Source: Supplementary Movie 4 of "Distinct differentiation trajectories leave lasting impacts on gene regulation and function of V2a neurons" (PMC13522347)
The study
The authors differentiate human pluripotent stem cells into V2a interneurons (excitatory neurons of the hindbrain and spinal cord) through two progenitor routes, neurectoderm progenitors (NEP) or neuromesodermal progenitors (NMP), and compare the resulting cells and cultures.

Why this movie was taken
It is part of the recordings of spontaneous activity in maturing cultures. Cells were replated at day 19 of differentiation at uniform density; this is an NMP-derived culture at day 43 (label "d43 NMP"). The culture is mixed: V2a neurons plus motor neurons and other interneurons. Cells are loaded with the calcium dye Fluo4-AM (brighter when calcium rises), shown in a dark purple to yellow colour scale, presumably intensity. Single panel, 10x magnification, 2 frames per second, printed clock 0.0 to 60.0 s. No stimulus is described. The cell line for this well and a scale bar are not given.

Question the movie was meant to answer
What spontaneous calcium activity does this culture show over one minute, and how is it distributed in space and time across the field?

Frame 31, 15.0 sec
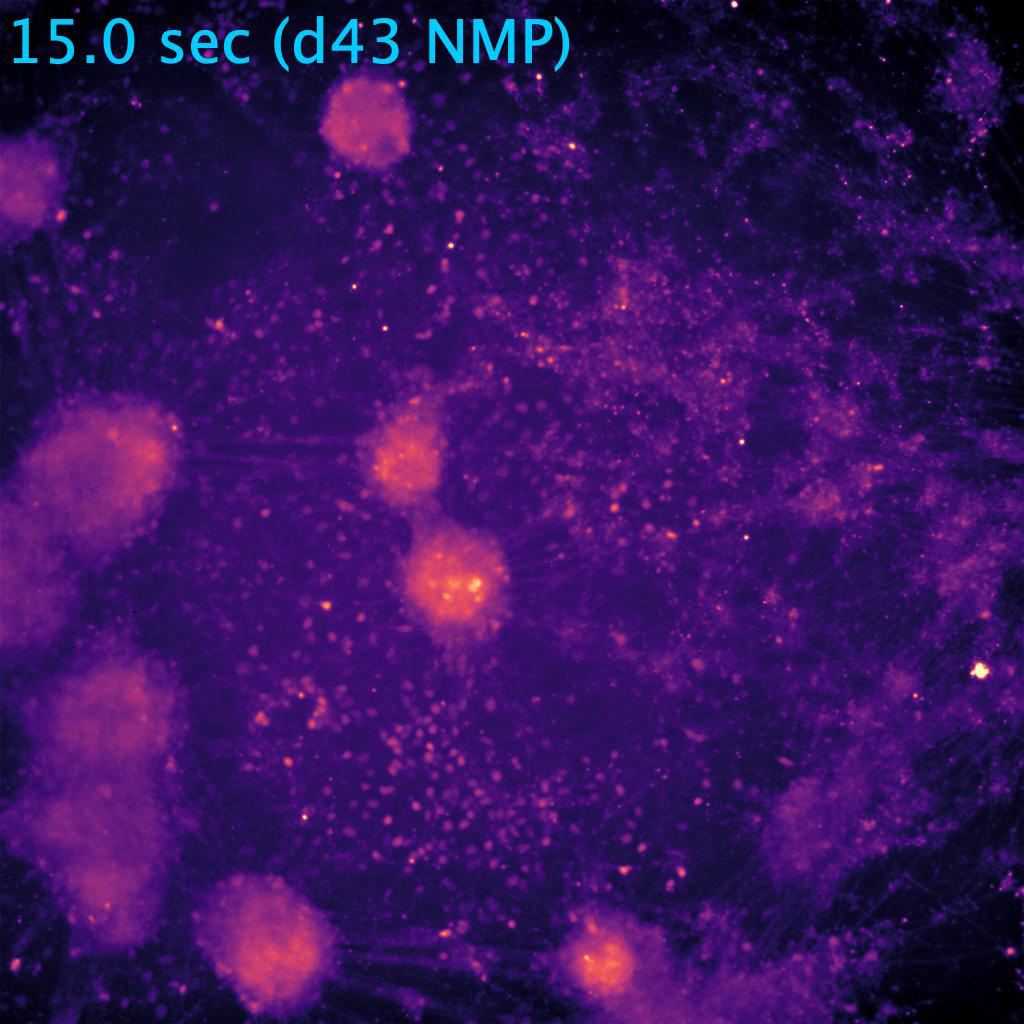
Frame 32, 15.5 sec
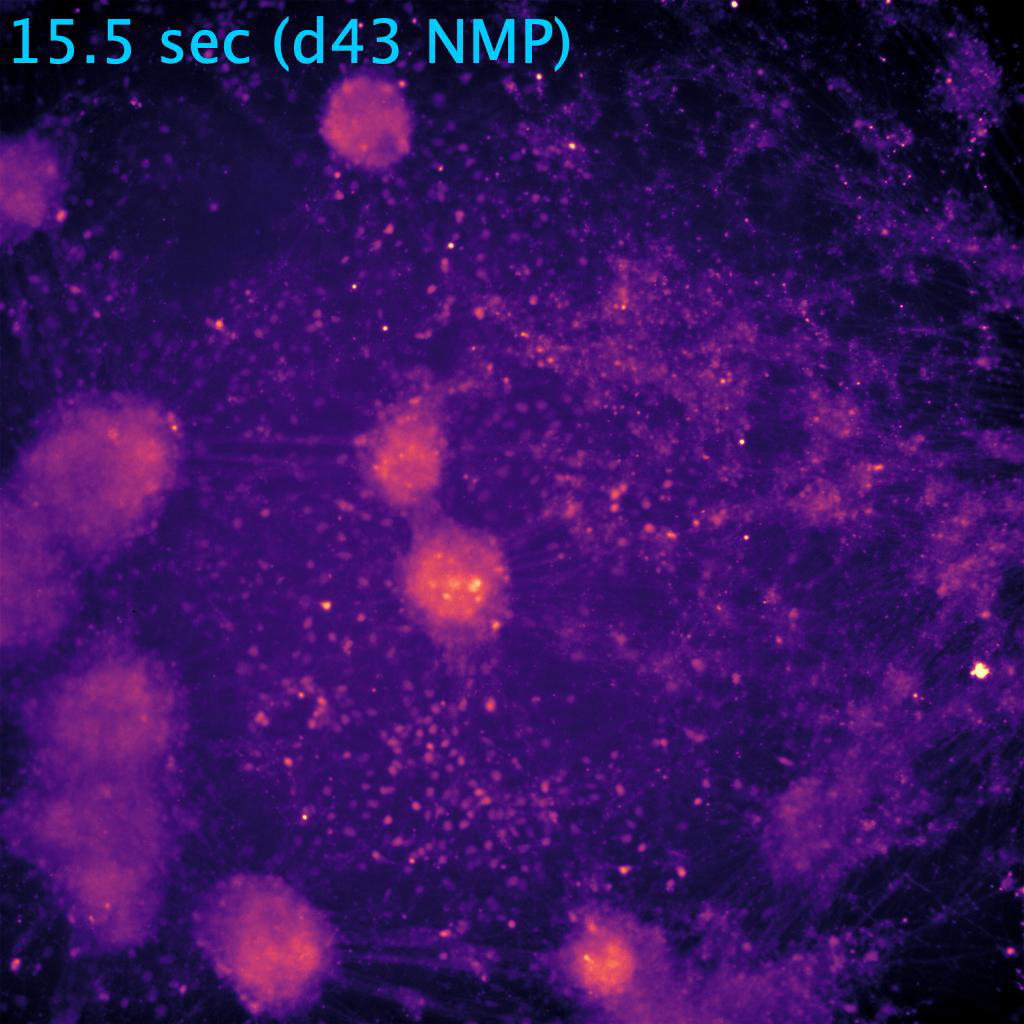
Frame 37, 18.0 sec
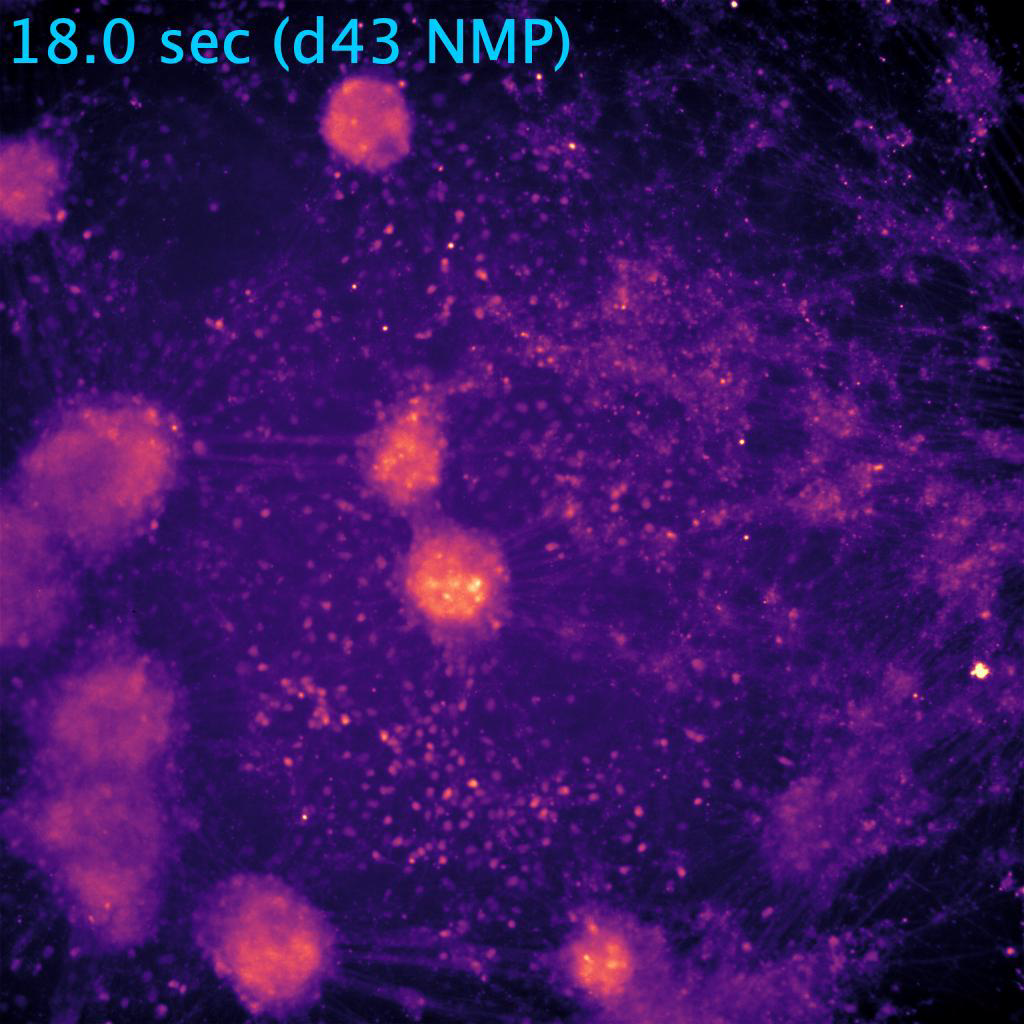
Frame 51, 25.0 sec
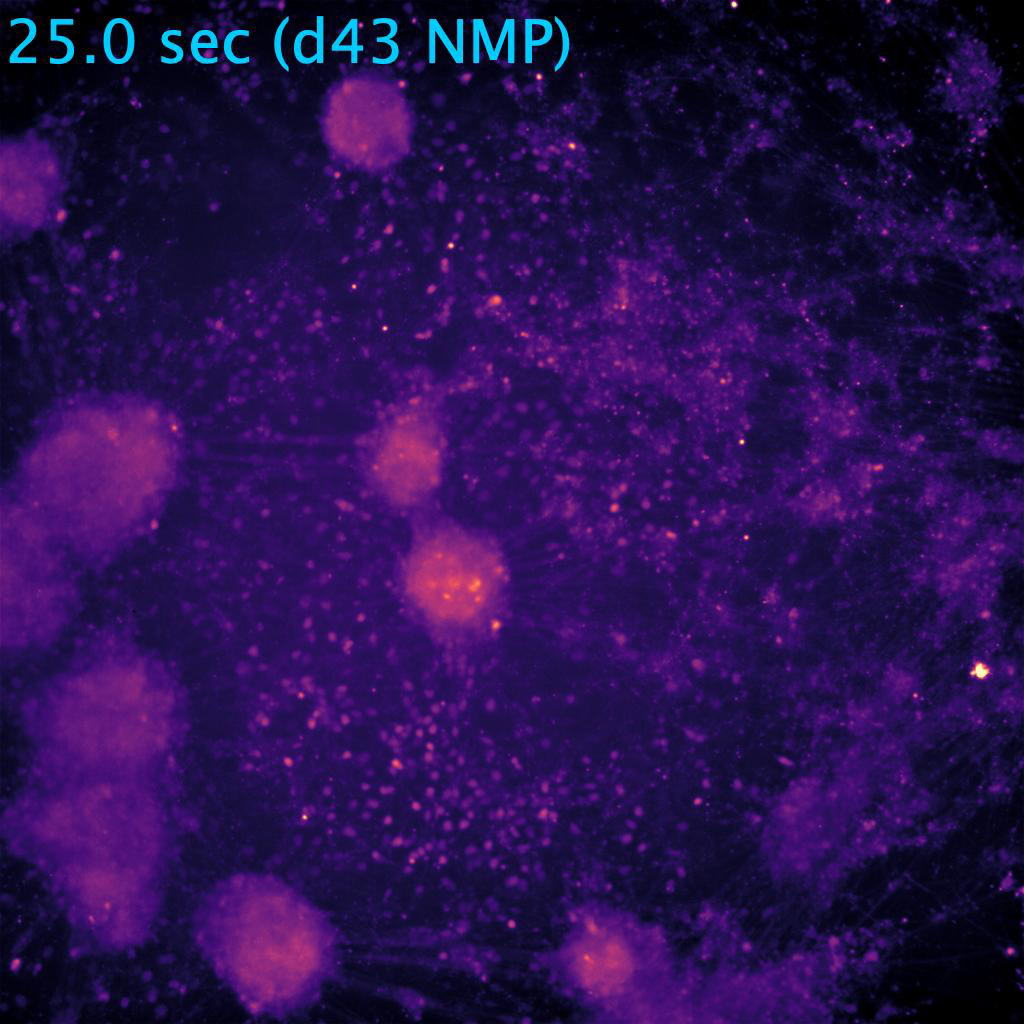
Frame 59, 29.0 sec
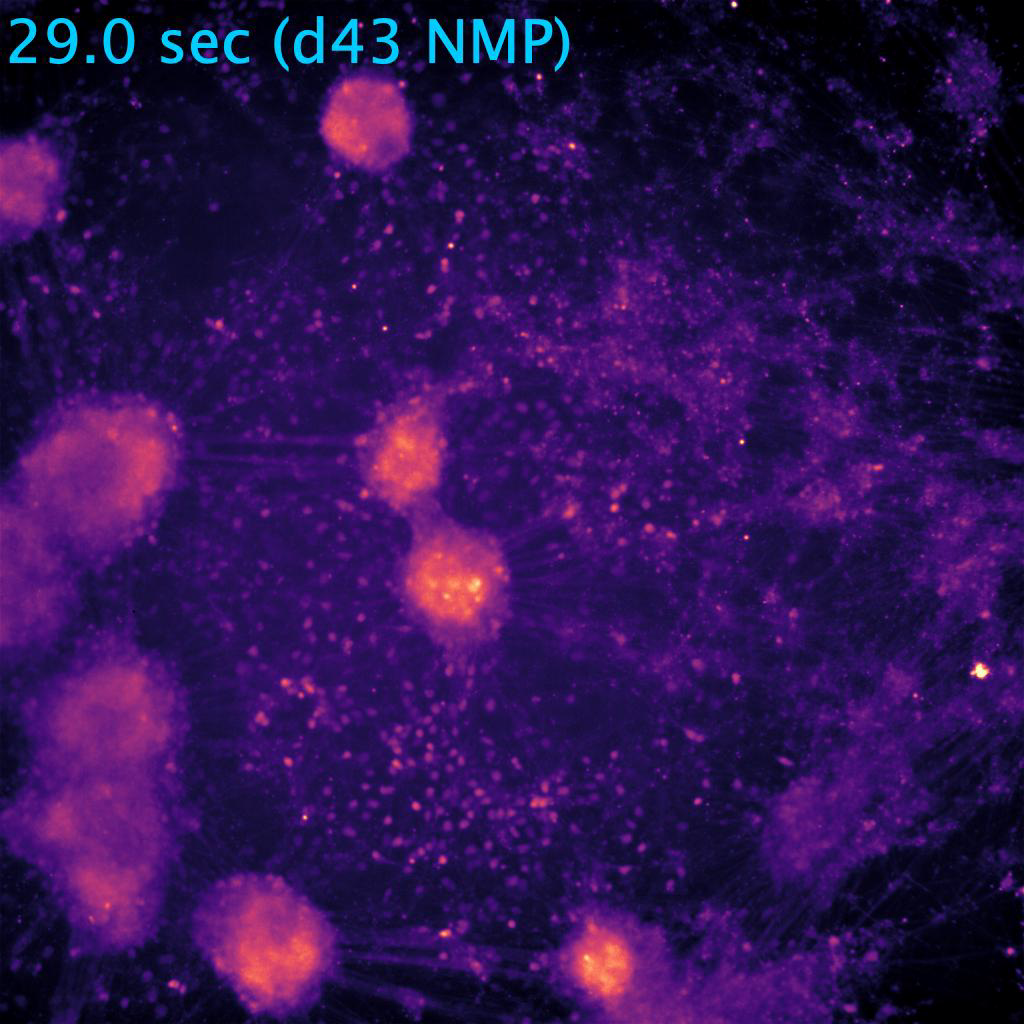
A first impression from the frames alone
Weak events appear before every other strong burst and do not impose the usual silence. Frames show strong bursts peaking near 2.5, 16.5-17, 30, 45.5 and 58.5 s. Weak, incomplete events occur only before the third and fifth events (near 14 s and 41 s), each about 3-4 s ahead of a full burst. The other two bursts have no weak forerunner. The two strong-to-strong intervals containing a weak event (about 14-14.5 and 15.5 s) are slightly longer than the two without (about 13-13.5 and 13 s). Inference: a failed ignition may spend too little vesicle supply or potassium current to reset the network, yet delay the next burst slightly. The alternation could reflect slow memory in the network, such as a slow adaptation variable, or be chance from two examples.

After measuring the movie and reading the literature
One stalled build-up before a network burst
In one minute of a human nerve-cell culture, a small group of cells lit up and faded before 1 of 4 whole-field bursts (doubtfully before a second), but the other two bursts also had a build-up, so the "every other burst" pattern is not supported.

The alternation cannot be established here: one field, four intervals, and one of the two weak events falls within the shuffle null. No mechanism can be tested, and no second day 43 NMP movie exists.

What is seen: five whole-field bursts in a minute, 13.0 to 15.5 s apart. Before the 16.6 s burst, all ten aggregates rise by 5.6-11.2% of a burst and fall again, and 62 of 1277 bright spots rise together against a shuffled 99% limit of 33. The pattern is patchy and the field does not move by more than 0.1 pixel, so lamp flicker or drift is unlikely. The event near 41 s is doubtful: 30 spots, within the null, and two of ten aggregates peak at other times.

The claim that the other two bursts lack a forerunner fails in both cases. The number of rising spots climbs for 1.5-3.5 s before 30 and 58.5 s, to a size like that of the 14 s event, but continues into the burst. Across the four intervals, activity starts 9.9-10.6 s after the previous burst, or 9.6-11.1 s over three thresholds; the time left until the next burst varies more. The search began at 8 s, and the third onset is weak.

The inference is recovery for about ten seconds, then ignition that can stall; an interval with a stall is longer almost by definition. I put this at about 60%. Several measurements weaken it. Cells of the 14 s event return in later climbs, but almost as strongly in quiet periods, so they are not shown to be a starter group. Cells at 40-42 and 43-44 s overlap only at chance. Bursts after the labelled events are smaller in five of six regions, as partial depletion would predict; with four bursts this has a chance of about one in six, like the interval ranking.

Day 23 NEP bursts are abrupt in two of two cases, so the counting does not always produce a climb, but age, lineage and image scaling differ.

The paper counts synchronous bursts; the passages I read do not mention weak events, and Supplementary Fig 9 shows one NMP burst. Fig 4D could not be displayed and MOESM13 is unread. The nearest known result is refractory-plus-random burst timing in cortical cultures, with failed small events known from breathing circuits. What remains is one clear stalled build-up in one human culture: ordinary in kind, of modest interest.

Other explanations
1) Slow network memory producing alternation. FOR: order weak, none, weak, none; intervals alternate long, short, long, short. AGAINST: 1 of 2 weak events within the null; 2 of 2 "no forerunner" bursts have a build-up; ranking chance 1/6. About 8%.
2) A weak event partly depletes the network, delaying and weakening the next burst. FOR: the two intervals are about 1-2.5 s longer; bursts after labelled events are smaller than both others in 5 of 6 ROIs printed (for example centre 29.9 and 28.4 vs 33.1 and 31.9; lower-left is the exception, 47.9 and 45.3 vs 51.5 and 46.3). AGAINST: ROIs are not independent, so the chance remains about 1/6; bleaching, peak saturation and 2 Hz sampling of sharp peaks affect amplitude. Cannot be tested without perturbation. About 20%.
3) Independent local activity coinciding by chance. Not excluded at 23, 37, 41 and 52-54 s; for 14 s, 62 spots vs null 99% of 33. Under 3% for 14 s, about 35% for 41 s.
4) Lamp, focus or movement. Patchy map, shift at most 0.1 px. Under 2%.
5) Scattered light from aggregates. Local-contrast subtraction used, and up to 53 free spots rise at 14 s. Minor.
6) Burstlet-like separate rhythm population. No cell type identified, no regular weak rhythm shown, and recurrence is unspecific. About 5-10%.

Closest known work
Nearest opened: PMC3795681, cortical cultures whose network bursts are described as Poisson with a refractory period, from adaptation plus synaptic depression. Same: recovery then random ignition. Differs: rat-type cortical cultures with inhibition blocked, all-or-none bursts, no stalled build-up in the passages read. Left as new: only one clear stalled build-up in a human NMP-derived culture.
PMC6964920, PMC9023056 (opened): preBotzinger burstlets, weak events in a subset of cells that may fail to recruit a full burst. Same in kind; differs in tissue, motor output and model.
PMC6811747 (opened): hindbrain Chx10 (V2a) cultures, whole-culture bursts every 2-10 s with practically no spikes between; no stalled events in passages read.
PMC5308898 (opened): stem-cell spinal circuitoids, burst rate and regularity depend on cell mix; no aborted events in passages read.
PMC4837393 (opened): event size versus preceding and following quiet time in cortex slice cultures; cites such a relation in rat spinal cultures. This is the first reader's proposed type of test.
PMC5808224 (opened): adaptation model of interburst interval.

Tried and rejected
Cell recurrence as evidence for a special starter group: rejected, because quiet-period cell sets recur almost as strongly. Exponential-plus-line residuals: curved at window starts, not used for sizes. Three-frame event maps: contaminated by the following burst at 28, 43 and partly 14 s; used only for the patchy pattern at 14 s. Mean change in burst-active area there was small (0.30 at 14 s, 0.41 at 40.5 s) for this reason. Savitzky-Golay peaks in other movies: spurious ones beside the d23 NEP bursts, absent in spot counts. d23 NEP spot counts used lower resolution and adapted settings, so they are not an identical measure. First script failed on an index error.

